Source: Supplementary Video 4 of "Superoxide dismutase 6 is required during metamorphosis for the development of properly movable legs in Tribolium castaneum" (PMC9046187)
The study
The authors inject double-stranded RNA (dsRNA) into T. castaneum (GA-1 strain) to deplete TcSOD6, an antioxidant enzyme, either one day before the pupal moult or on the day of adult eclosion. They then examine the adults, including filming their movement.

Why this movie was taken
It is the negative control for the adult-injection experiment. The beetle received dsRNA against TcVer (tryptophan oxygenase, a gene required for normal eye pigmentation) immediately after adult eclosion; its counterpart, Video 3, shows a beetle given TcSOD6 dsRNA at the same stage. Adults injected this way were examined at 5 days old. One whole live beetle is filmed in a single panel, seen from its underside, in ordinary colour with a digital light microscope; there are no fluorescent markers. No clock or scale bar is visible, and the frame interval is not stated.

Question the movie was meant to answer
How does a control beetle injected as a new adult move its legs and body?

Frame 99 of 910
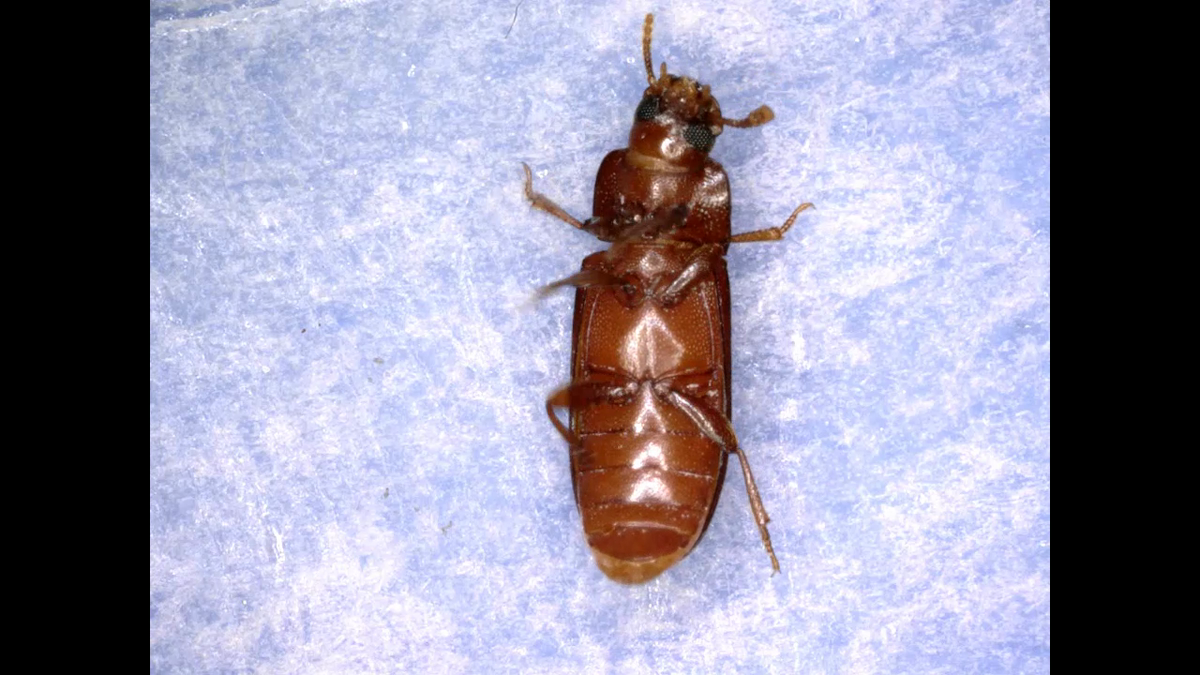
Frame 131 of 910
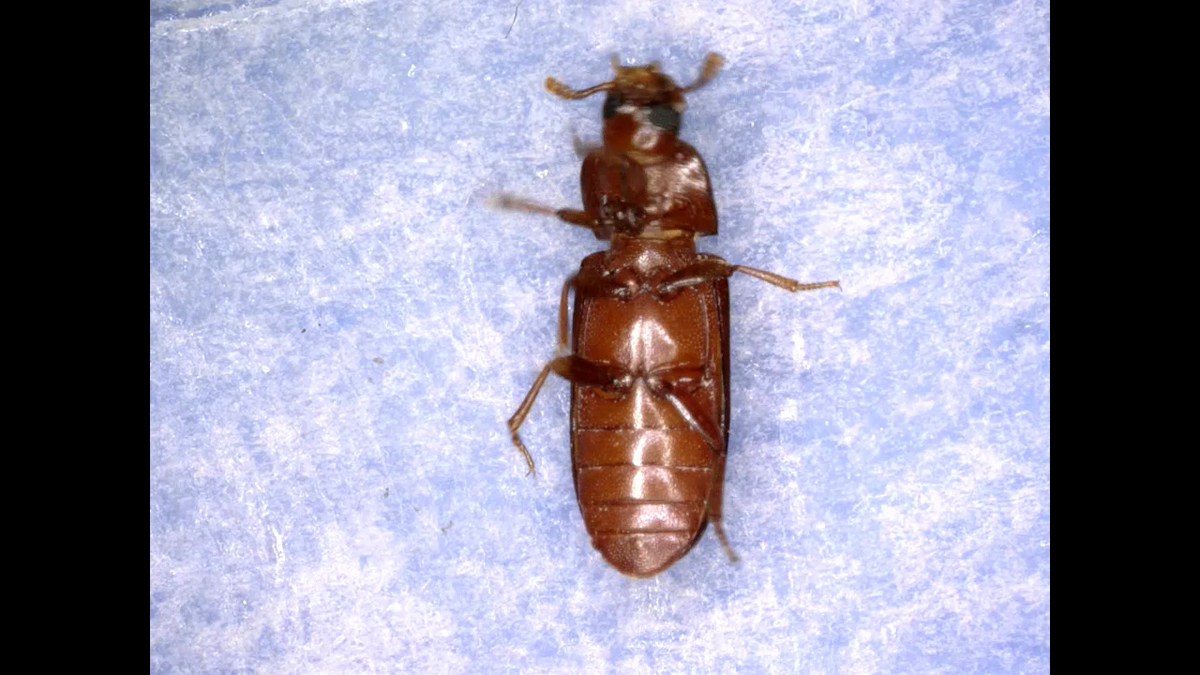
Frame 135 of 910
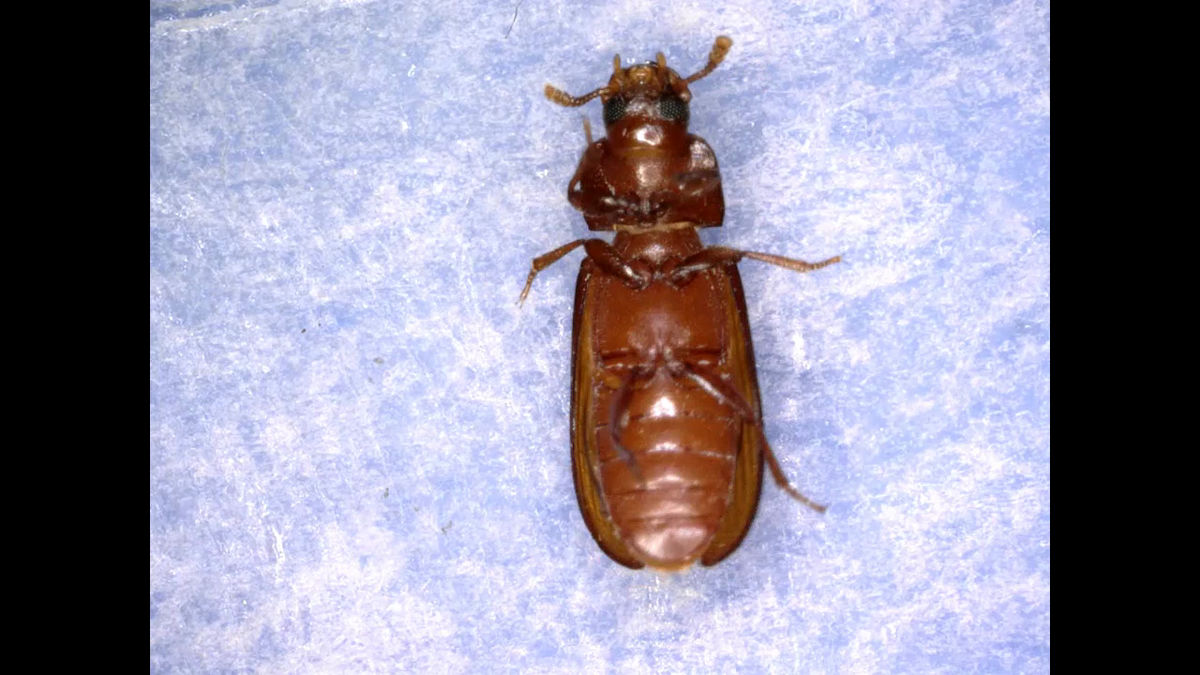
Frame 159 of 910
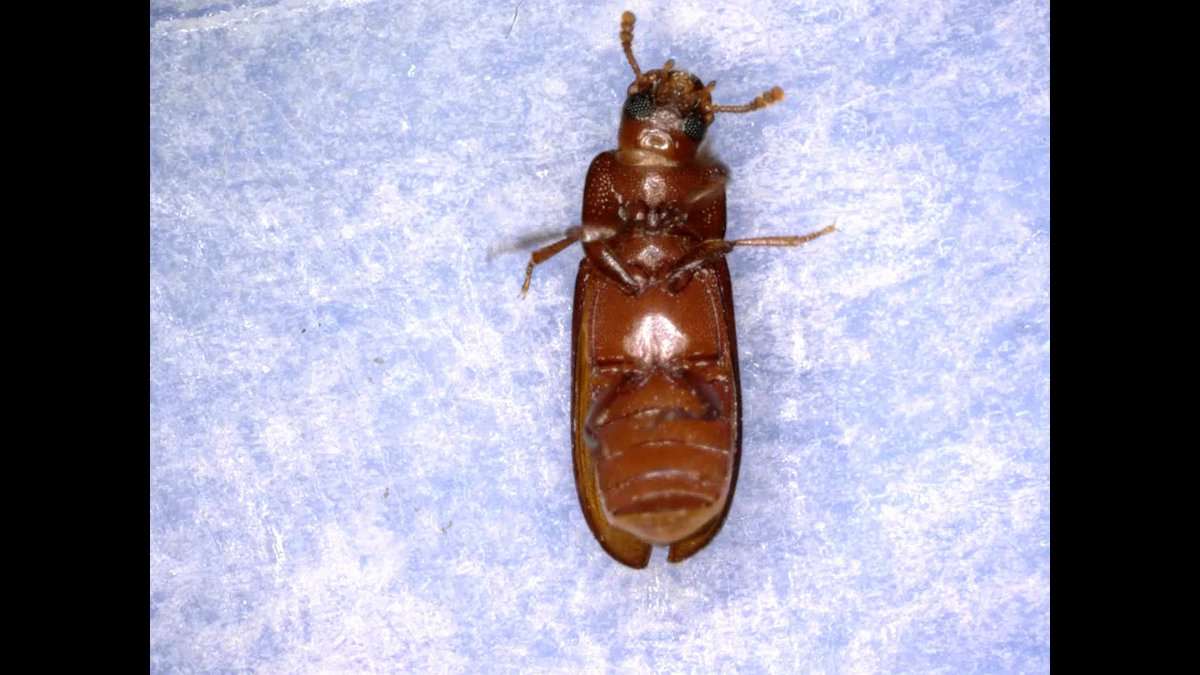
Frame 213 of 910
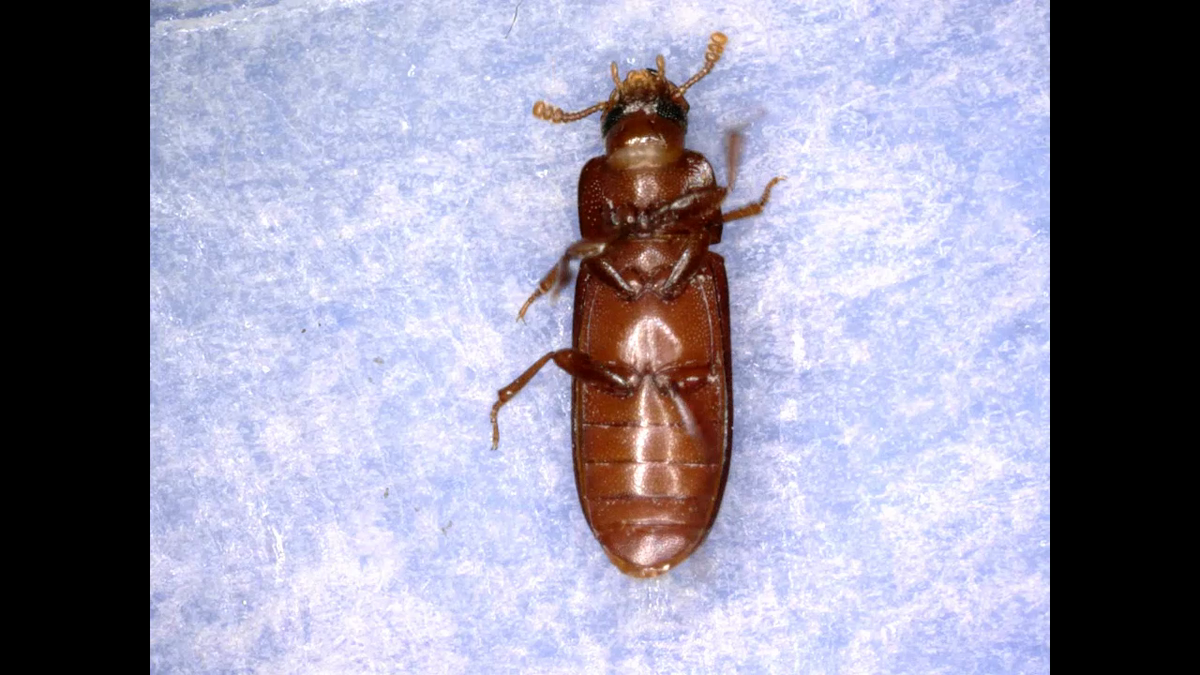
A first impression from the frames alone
The elytral push may pitch the trunk, so the attempt may not be mechanically empty. Seen: at frames 1-131 the metasternum carries a bright specular patch in nearly the same place. At 135, with the elytra spread and the forebody extended, that patch almost vanishes and the brightest reflection lies farther back, at the abdominal base. By 156-159 the metasternal patch is back although the elytra are still partly open. Inference: the reflection from a rigid convex plate depends on its tilt, so the wing-bearing thorax probably pitched briefly and then settled. The rearward shift would fit the rear being levered up by elytra pressing on the ground. The notes record only that no roll followed. On this reading the push yields pitch but no roll, which points to missing lateral asymmetry rather than missing force.

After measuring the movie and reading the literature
Overturned beetles may rock the thorax without flipping
In two of four filmed overturned flour beetles the shine on the underside of the rear thorax vanished once while the body stretched forward, probably because the thorax briefly tilted, but what caused the tilt and whether it helps turning over cannot be told from these films.

Tests that would settle this come first: a side view and force measurement. Neither exists, so cause and mechanical effect are untested.

An overturned control beetle extends its forebody and opens its elytra without turning over. The first reader saw the reflection on the metasternum, the ventral plate of the rear thorax, vanish. That is correct. The patch holds 23.0 +/- 1.5 elsewhere, falls to 3.7 at frame 135 and 1-2 at 137-145, and returns by 151-155. No leg covers the plate, background changes by under 1.5 %, and a neighbouring spot stays bright. A comparable loss occurs once in Video 3, a TcSOD6-depleted adult-injected beetle, at 257-307: 2 events, 2 of 4 beetles. A second dimming there, near 567-573, is partial. Video 2 shows only a mild form, and I saw none in Video 1, though single-frame minima in these two were not inspected.

Tilt is the best reading. The posterior part of the patch brightens before and after the main loss, and alone in the weaker opening at 605-613, as if the reflection walked off the rear edge. In the main event the abdominal sutures also bow toward the head from 135 to 143 (by eye), as rings do when the rear rises. Three results limit this. The mesosternal spot hardly moved, so a rigid tilt of the whole thorax is not shown. In Video 3 the abdominal-base reflection persisted, so only the metathorax seems to tilt there. Automatic suture tracking failed.

The elytral lever is doubtful as sole cause. In the main event the patch recovers while the elytra are wide, and its brightness follows forebody shift (0.92) rather than elytral area (-0.29; one event, dependent frames). In Video 3 width increases by only about 5 %, while the hind-coxal template moves forward about 20 px and membrane opens behind the coxae. Wide spread is thus not needed in that one event; downward pressure without spread is not excluded.

That asymmetry rather than force is missing has no support here. In cockroaches, wing pushing produces visible pitch yet lacks the energy to somersault, and rolling succeeds with leg flailing (PMC8315797). Visible pitch does not show adequate force.

The source-paper passages, Figures 5 and 7 and the supplement discuss legs, survival and histology. I found no Tribolium report in a small search. This is a modest new case of a known kind, at most.

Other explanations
1. Elytra lever the rear off the ground (first reader). For: in the main event loss and elytral opening start in the same 2-frame step (133 to 135), and the elytral tips stay put. Against: patch returns with elytra still wide; in Video 3 it is lost with width at y 450 only about 5 % greater (167-169 to about 177 px; some rows broken). Pressing down without sideways spread remains possible. 0.35.
2. Trunk flexion or extension that accompanies elytral unlocking, tilt as by-product. For: association with forward shift in 2 of 2 full-loss events; pale membrane opens behind the hind coxae in Video 3. Against: association only; muscle action is not visible. 0.45. Not exclusive of 1.
3. Plate deformation by thoracic muscles. For: mesosternal spot steady, abdominal reflection steady in Video 3. Against: plate outline unchanged by eye; abdomen changes in the main event. 0.2.
4. Middle legs pushing. Spread at 133-147 and in Video 3; contact not visible. Possible contributor 0.2.
5. Leg shading, exposure change, splice. Rejected for the main event, under 0.03.

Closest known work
PMC8315797 (opened by keyword): overturned discoid cockroaches push opened wings on the ground, pitch forward, repeatedly fail, and usually right by rolling; wing opening lacks the energy for the pitch barrier but lowers the roll barrier. Same: body pitch in failed attempts with wings opened. Differs: pitch was large and observed directly there; here it is inferred, and no roll or righting followed. Left as new: only the Tribolium case and its association with forward body extension.
PMC3116849 and PMC8955093 (abstract only): click-beetle righting by a specialised thoracic hinge and jump.
PMC9975656 (opened by keyword): elytra review, no match for righting terms.
PMC5052563 (abstract only): Tribolium elytra as protection; abstract does not mention righting.

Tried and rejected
My first draft counted two full losses in Video 3; the 40 % threshold finds one, and the second is partial. Exposure, shading and splice rejected. Elytral area as governing variable: -0.29. Mesosternal highlight as second tilt gauge: no shift, against rigid pterothoracic tilt. Abdominal-base reflection in Video 3: not lost, against whole-trunk tilt there. Template tracking of abdominal sutures failed in both movies, so bowing rests on my eye. Automatic widths were broken in many rows, including the closed-elytra baseline of the main movie at y 450. Tilt angle not estimated.

